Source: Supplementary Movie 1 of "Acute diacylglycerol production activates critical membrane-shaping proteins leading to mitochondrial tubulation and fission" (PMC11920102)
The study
The authors use a drug-inducible system to change the lipids of the outer mitochondrial membrane (OMM) in living cultured cells, and examine mitochondrial shape and membrane-shaping proteins. Rapamycin links an FKBP-tagged bacterial enzyme (BcPI-PLC3A, made to convert phosphatidylinositol to diacylglycerol, DAG) to an FRB anchor on the OMM.

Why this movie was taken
It follows the system live in COS-7 cells carrying the active enzyme. Four panels show the same field by confocal microscopy: top left, the enzyme (FKBP-BcPI-PLC3A, inverted grey, dark is signal); top right, the OMM anchor (OMM-FRB, white), marking mitochondria; bottom left, a DAG sensor (NES-MmPKD C1a,b, green); bottom right, mCherry-tagged Drp1, a dynamin-like GTPase (magenta). Rapamycin (100 nM) was added about 3-5 s before filming began. Printed: 0-160 s, 170 frames, 0.93694 s apart, played at 5 frames/s; the file holds extra repeated frames. Scale bar 5 µm.

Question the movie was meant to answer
After rapamycin, do the distributions of the enzyme, DAG sensor and Drp1, or the form of the mitochondria, change, and if so when and where?

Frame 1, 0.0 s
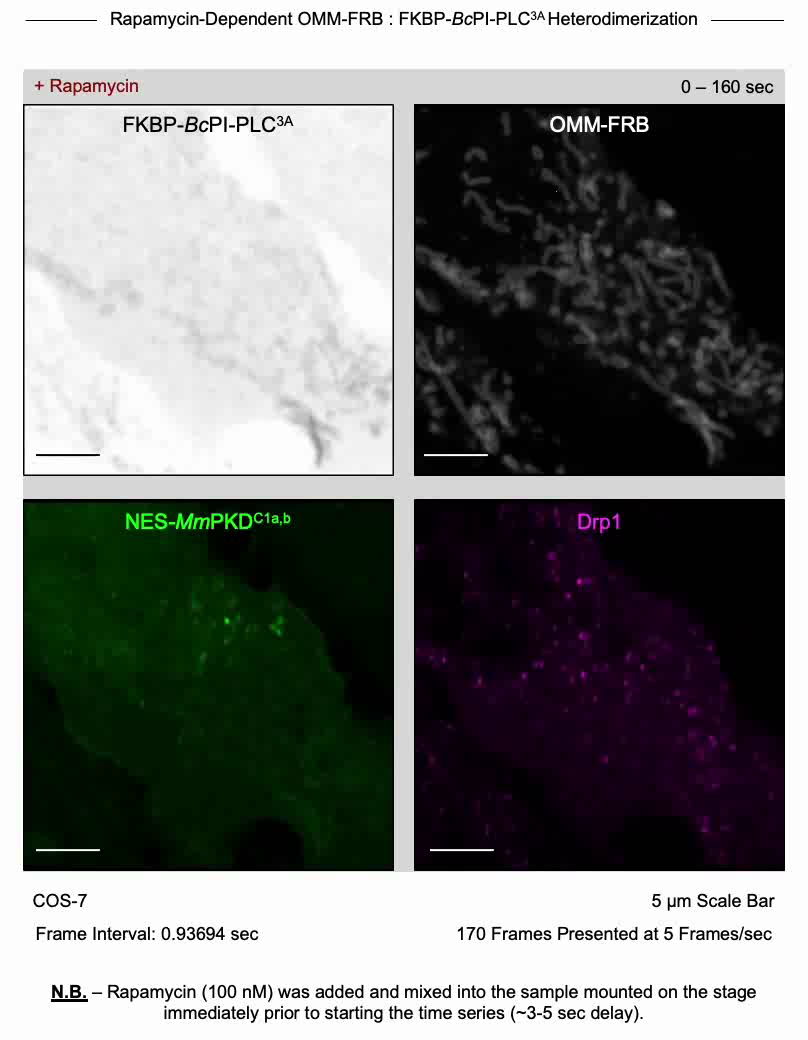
Mitochondria in these COS-7 cells form a network whose shape depends on the balance of fusion and fission. From other work, Drp1 cycles between a cytosolic pool and oligomers on the OMM, where receptors such as Mff help it assemble and constrict the tubule. Mitochondria also hold phosphatidylinositol, supplied largely from the ER, and a related split PI-PLC anchored on the OMM produced transient DAG there (PMC7054989). Rapamycin should bring the cytosolic PI-PLC to its FRB anchor, where it can cleave this lipid and leave DAG in the membrane. The C1-domain sensor should follow that DAG, testing whether a local lipid change alters Drp1 or mitochondrial form.

At this first time point, the mitochondria are mostly separate rods and curved tubules, with some shorter pieces, and show no general collapse. The enzyme is still largely diffuse, but it already faintly traces mitochondria, most clearly in the tapering peripheral bundle. Capture has probably begun in the 3-5 s since rapamycin was added, although channel bleed-through could contribute, so this is not a true untreated baseline. The DAG sensor is mostly diffuse, strongest over the probable nucleus, with a cluster of puncta that is probably a resting Golgi or endosomal DAG pool. It follows the tapering bundle faintly, but the opening frame is too coarse to say whether that is new DAG. Drp1 has both a diffuse pool and scattered puncta, as expected of ongoing, ordinary assembly.

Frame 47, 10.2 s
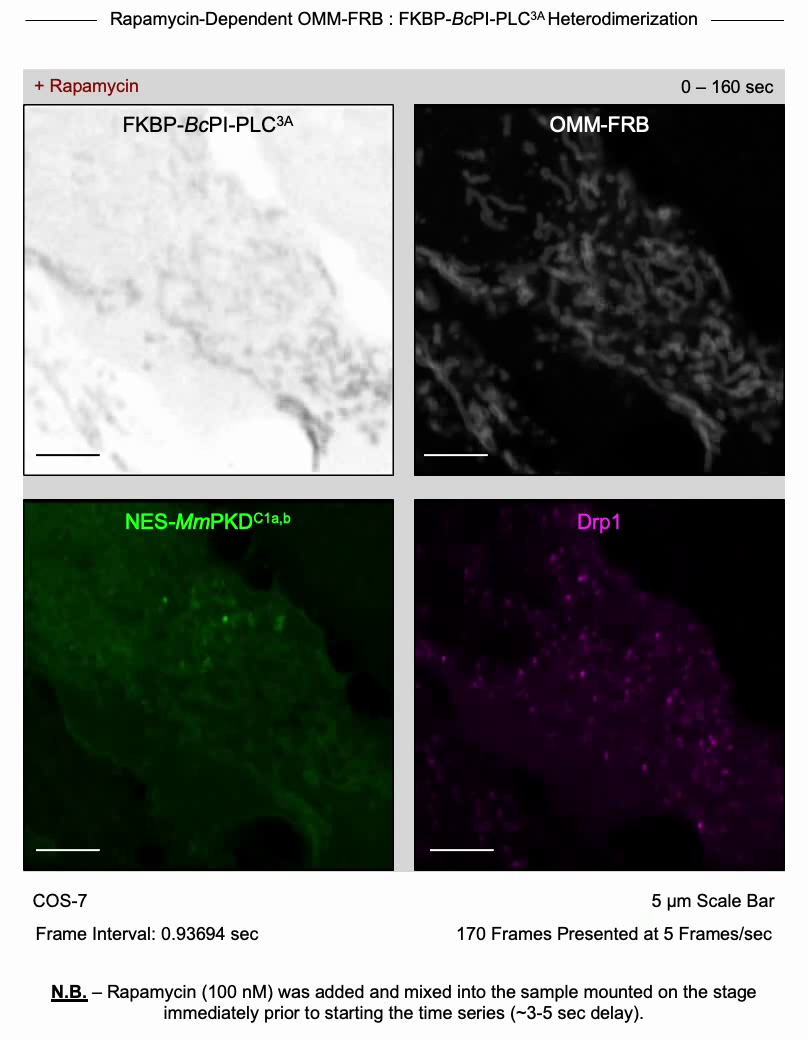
Rapamycin is now moving the PI-PLC from the cytosol onto the OMM. Over these 10 s the contrast between mitochondria and the surrounding cytosol rises by nearly half, clearest in the tapering bundle and the neighbouring peripheral mitochondria, then fainter but recognisable in the crowded interior. OMM-FRB does not brighten in parallel, so bleed-through alone cannot explain the rise. The apparent periphery-first order may partly reflect thinner cytoplasm, with less unbound enzyme masking the captured pool. Recruitment is still incomplete.

The DAG sensor already outlines mitochondria weakly. From about 2-5 s it traces the tapering bundle and the lower-right rods, where it exceeds the nearby cytosol by about a third, and it follows interior mitochondria more faintly. This is probably DAG being made at the OMM within seconds of enzyme arrival. The trace levels off by about 5-8 s while captured enzyme keeps climbing, so it is not simply enzyme bleed-through, but some resting sensor on mitochondria cannot be excluded without an untreated baseline. The resting puncta persist.

Drp1 forms many scattered puncta, sharpest near 5 s and somewhat weaker by 10 s, a change still within what image quality could produce. The mitochondria remain rods and curved tubules that bend and move a little, so enzyme arrival and weak sensor capture precede any clear change in mitochondrial form.

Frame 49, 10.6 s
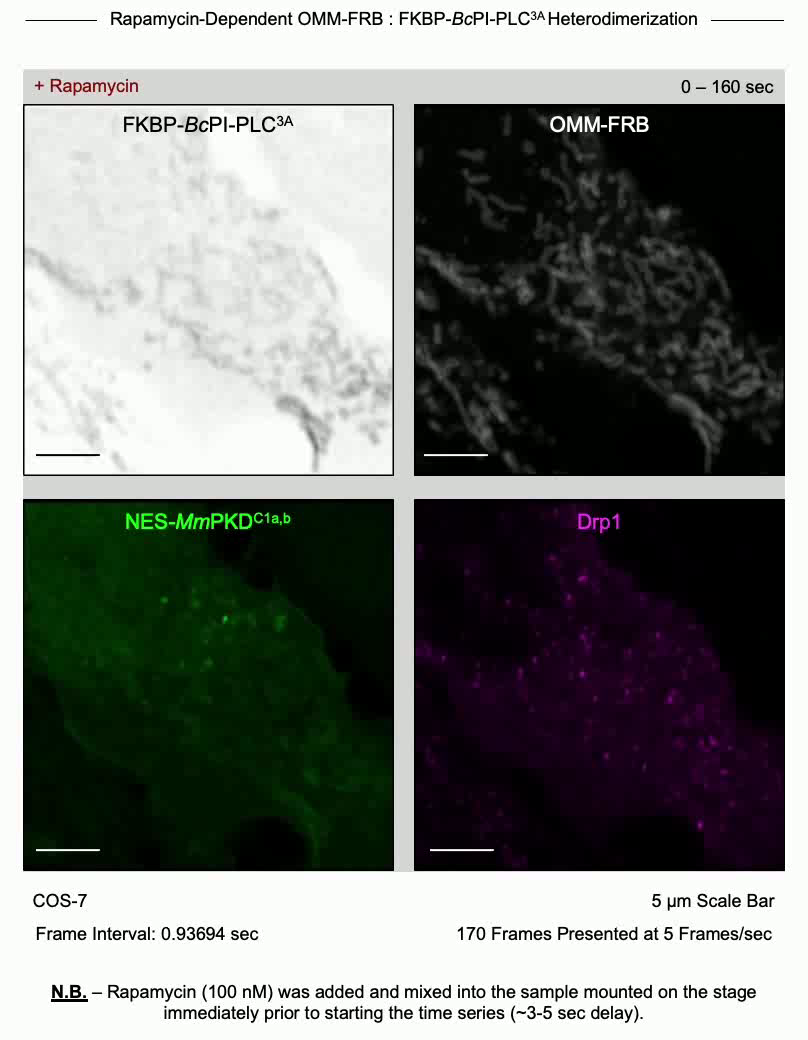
The system did not visibly change over this 0.4 s, which is shorter than one acquisition interval. The PI-PLC still traces the tapering bundle and neighbouring peripheral mitochondria, with a diffuse pool left in the cytosol, so its capture on the OMM persists but remains incomplete. The mitochondria keep the same rods and curved tubules.

Drp1 looks dimmer and some faint puncta drop out, but the brighter ones stay in place. The weak signal is smoothed in blocks by video compression, so a drop this abrupt is not by itself evidence that Drp1 oligomers are leaving the OMM.

The DAG sensor's bright puncta also persist. Fine detail in the interior is smoothed away, but the sensor still traces the tapering bundle and several lower-right mitochondria, so its weak OMM capture survives this step and probably reports local DAG.

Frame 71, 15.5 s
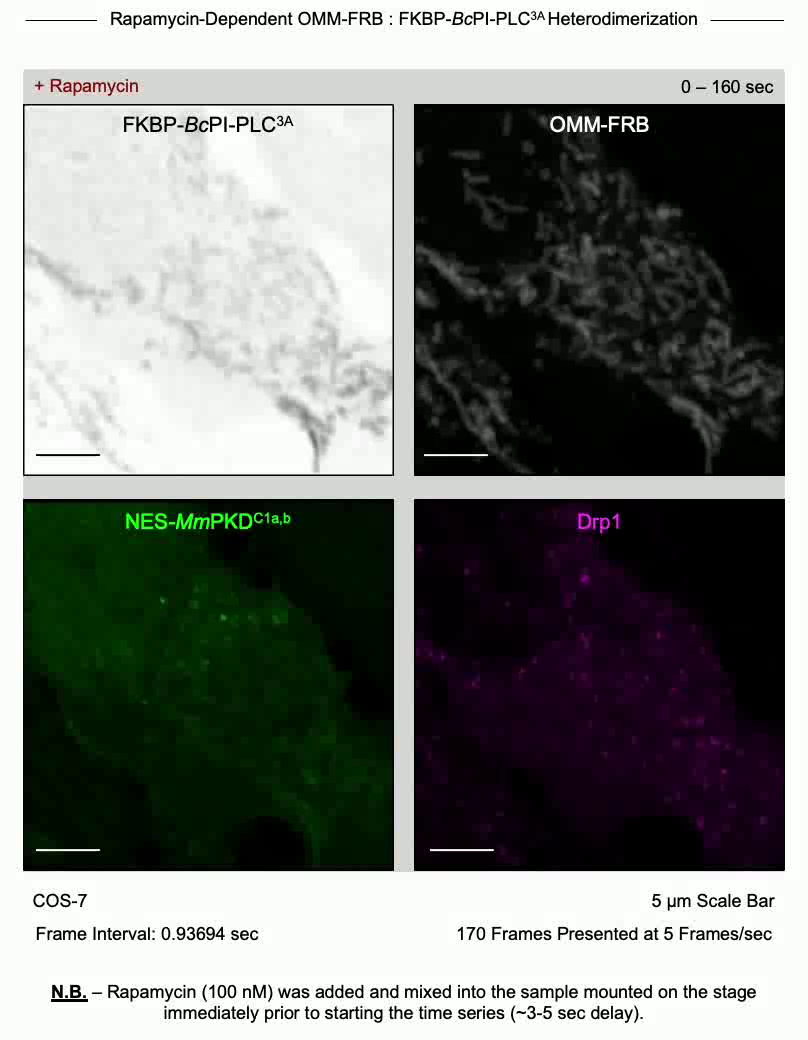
The PI-PLC is still accumulating on the OMM, more slowly than at first. Over these 5 s its contrast on the lower-right peripheral mitochondria rises by roughly a tenth, while interior mitochondria gain less and remain faint over a diffuse pool, so capture remains incomplete.

The mitochondria shift and bend slightly, and the tapering bundle changes its outline a little. This is probably ordinary cytoskeleton-based movement, because the rods and curved tubules keep their general form and no division or collapse can be followed.

Drp1 puncta are weakening, although several stay in place. The number of bright puncta falls by about a third from 10.6 s and by about two thirds from its sharpest moment near 5 s. Part of this comes as one abrupt step when the image becomes blockier, so compression exaggerates it, but some Drp1 may be leaving its oligomers. A real loss should persist once detail returns.

The DAG sensor's resting puncta also fade a little, while it still follows the bundle and lower-right mitochondria weakly. Enzyme arrival and weak OMM sensor capture therefore come before any secure shape response.

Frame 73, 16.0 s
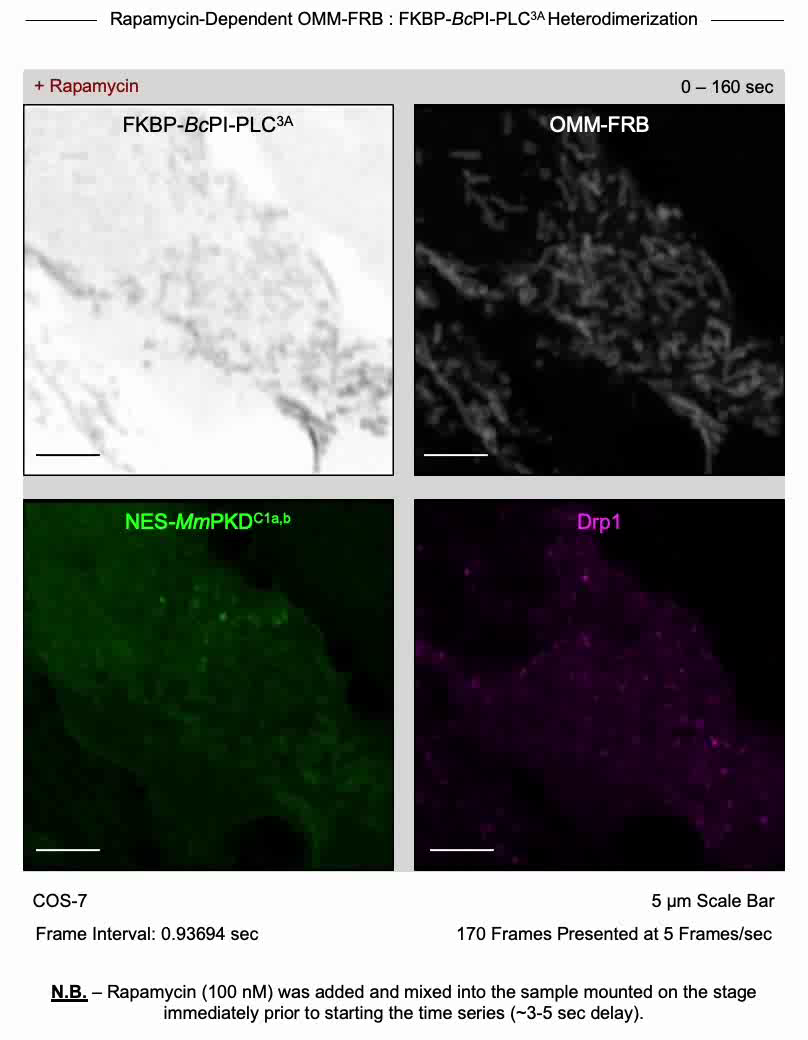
The system did not visibly change over this half second, which is less than one acquisition interval. The PI-PLC still traces the tapering bundle and neighbouring peripheral mitochondria over a residual cytosolic pool, so its capture on the OMM holds. The mitochondria look crisper but keep the same rods and curved tubules; the sharpening is image quality, not remodelling.

The brighter Drp1 puncta stay in place, including the one in the upper cell and those along the left-hand mitochondria. Their persistence argues against wholesale release of Drp1 from the OMM so far. The fainter puncta do not return with the sharper mitochondria, however, so a partial loss is becoming more likely, although Drp1 detail has not fully recovered.

The DAG sensor keeps its resting puncta and still follows the bundle and lower-right mitochondria weakly, in line with continuing low-level DAG at the OMM.

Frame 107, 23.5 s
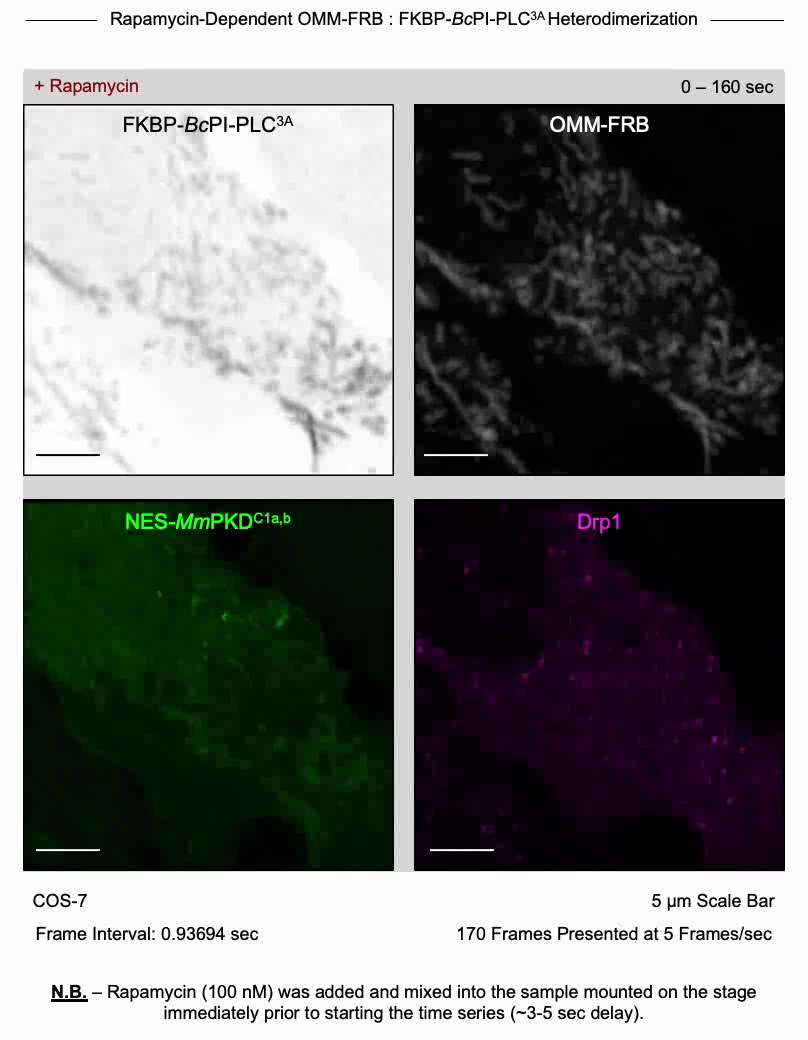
The PI-PLC is moving further onto the OMM, in the interior as well as the periphery. Over these 7.5 s its contrast rises by about a quarter on the lower-right mitochondria and by a similar or larger fraction on interior ones, which now stand out as individual rods as the diffuse pool pales. OMM-FRB does not brighten to match. This fits continued capture from a shrinking cytosolic pool, slower than the first step.

The DAG sensor follows mitochondria along the lower cell margin, in the tapering bundle and in the lower-right group, where OMM-FRB marks the same bodies. This weak capture is probably DAG at the OMM. It stays near its earlier level while enzyme climbs, so PI supply, DAG removal or lipid exchange may limit it. The resting puncta are still brighter.

Drp1 puncta persist in the interior and left-hand process, but there are fewer bright ones than in the first seconds. One sits steadily at the sharp bend of a thin lower-right tubule, as expected of an assembly at a possible fission site. The bundle's strands splay and a long tubule at the right edge becomes broken in outline; movement out of focus could do this, so fission there is not established.

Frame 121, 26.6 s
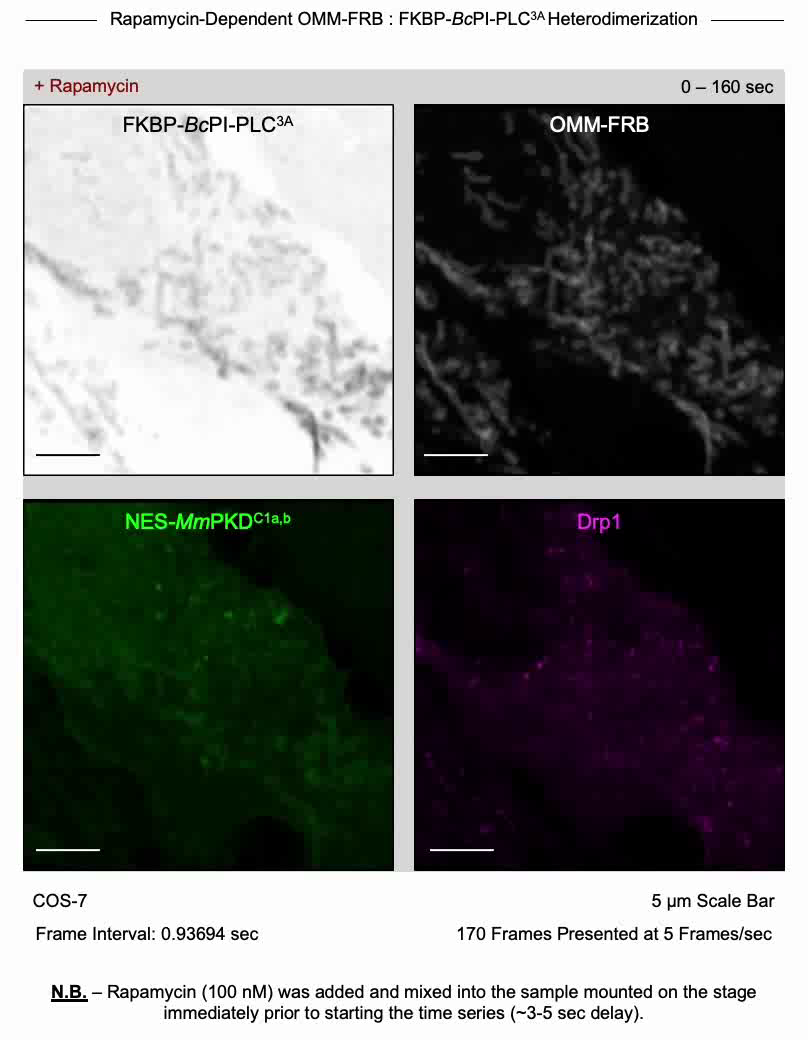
The Drp1 punctum at the bend of a thin lower-right tubule fades between about 24 and 26.6 s, while the tubule still reaches the bend. Drp1 is therefore lost from this site, perhaps through disassembly during constriction, although ordinary turnover could look the same. Elsewhere a reduced set of puncta holds, notably in the left-hand process, so release is not complete.

The PI-PLC is still accumulating on the OMM, with contrast up by nearly a tenth over these 3 s. It traces peripheral and interior rods, including an angular loop in the left interior that OMM-FRB also shows, while a faint diffuse pool remains.

The DAG sensor becomes patchier in the interior and stays on the lower-right mitochondria, though its streak along the lower margin is broken up. Weak DAG at the OMM is still the likely cause, and it appears to be extending to interior mitochondria. The new patches arrive partly with one abrupt image refresh, so their speed is uncertain.

The mitochondria bend and shift but remain mostly rods and curved tubules.

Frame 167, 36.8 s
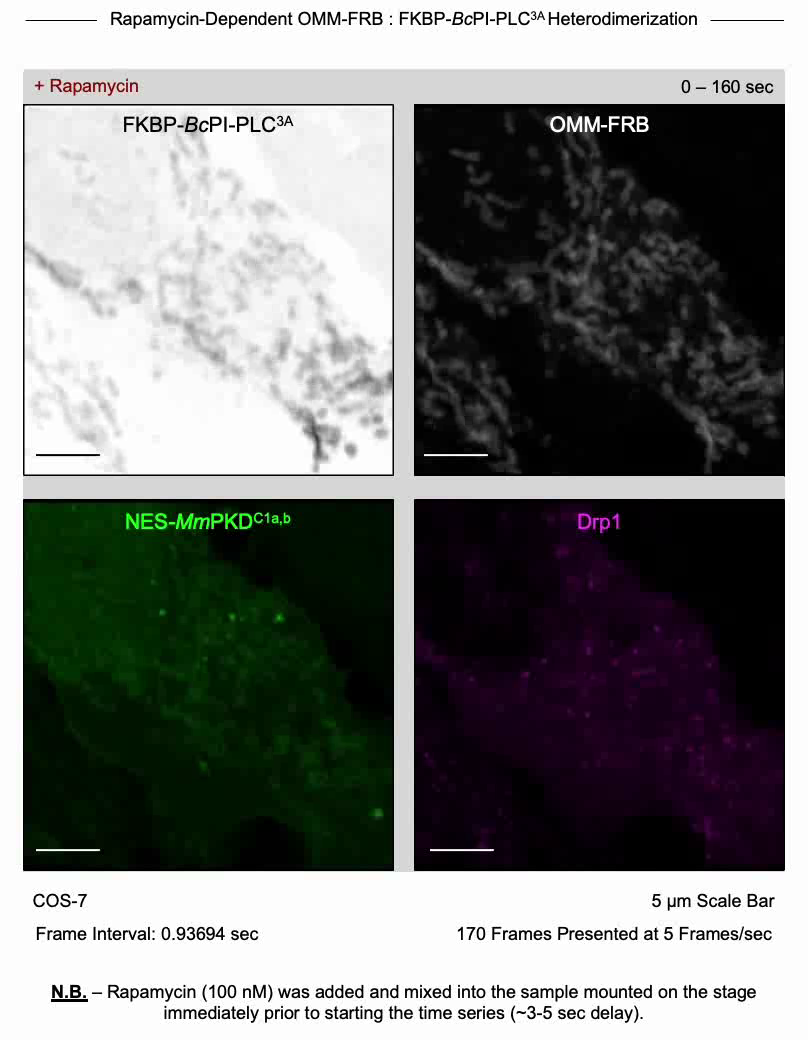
The mitochondria are beginning to divide and round up near the cell margin. In the lower-right group, the thin tubule that carried a Drp1 punctum at its bend parts there at about 27-30 s: its upright arm withdraws and leaves the other arm as a separate rod. The punctum had already faded, so Drp1 probably helped constrict this site and then disassembled, though the frames show only place and order. Beside the tapering bundle, one splayed strand shortens over several seconds, gains a bulbous end and finishes as a separate round body. Neighbouring pieces also become rounder, while rods in the lower-left cell turn wavier and some interior tubules curl.

The PI-PLC keeps accumulating on the OMM, with contrast up by about a tenth, so recruitment is still in progress while shape changes.

A DAG-sensor punctum appears in the last second at the right margin, on a small round body that already carried enzyme and OMM-FRB by 30 s. It is probably a rounded mitochondrion whose OMM now holds concentrated DAG, rather than a vesicle. The sensor also follows interior tubules more clearly than before, while its trace on the bundle weakens.

Drp1 retains a reduced set of puncta, without visible gathering where the marginal strand rounds.

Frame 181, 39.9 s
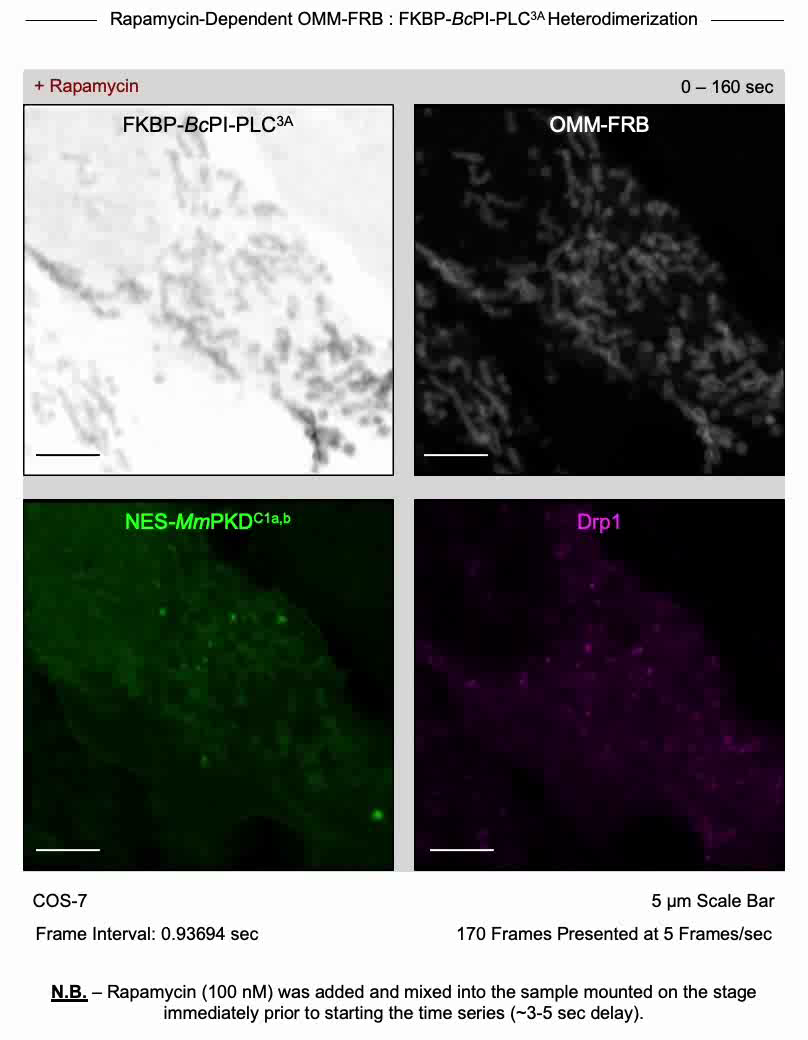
The mitochondria near the lower margin are separating into shorter pieces. A gap is open in the strand along that margin, in both PI-PLC and OMM-FRB, so local loss of enzyme cannot explain it. In the interior the angular loop is blurred but its left and lower sides can still be traced, so the change there is slight. Detail shifts in one compression refresh, so the speed and any individual scission cannot be read, and thin necks or focus could still hide connections.

The PI-PLC stays on these pieces and rises slightly further. The DAG-sensor punctum at the right margin brightens on a round body that OMM-FRB and the enzyme also mark, which favours DAG concentrated on one mitochondrion. It was round before the sensor gathered, so rounding came first here. A few small interior puncta also appear, over the weak mitochondrial trace that the sensor keeps in the interior.

Drp1 keeps scattered puncta while some in the left-hand process are fainter. No gathering at the gap is visible.

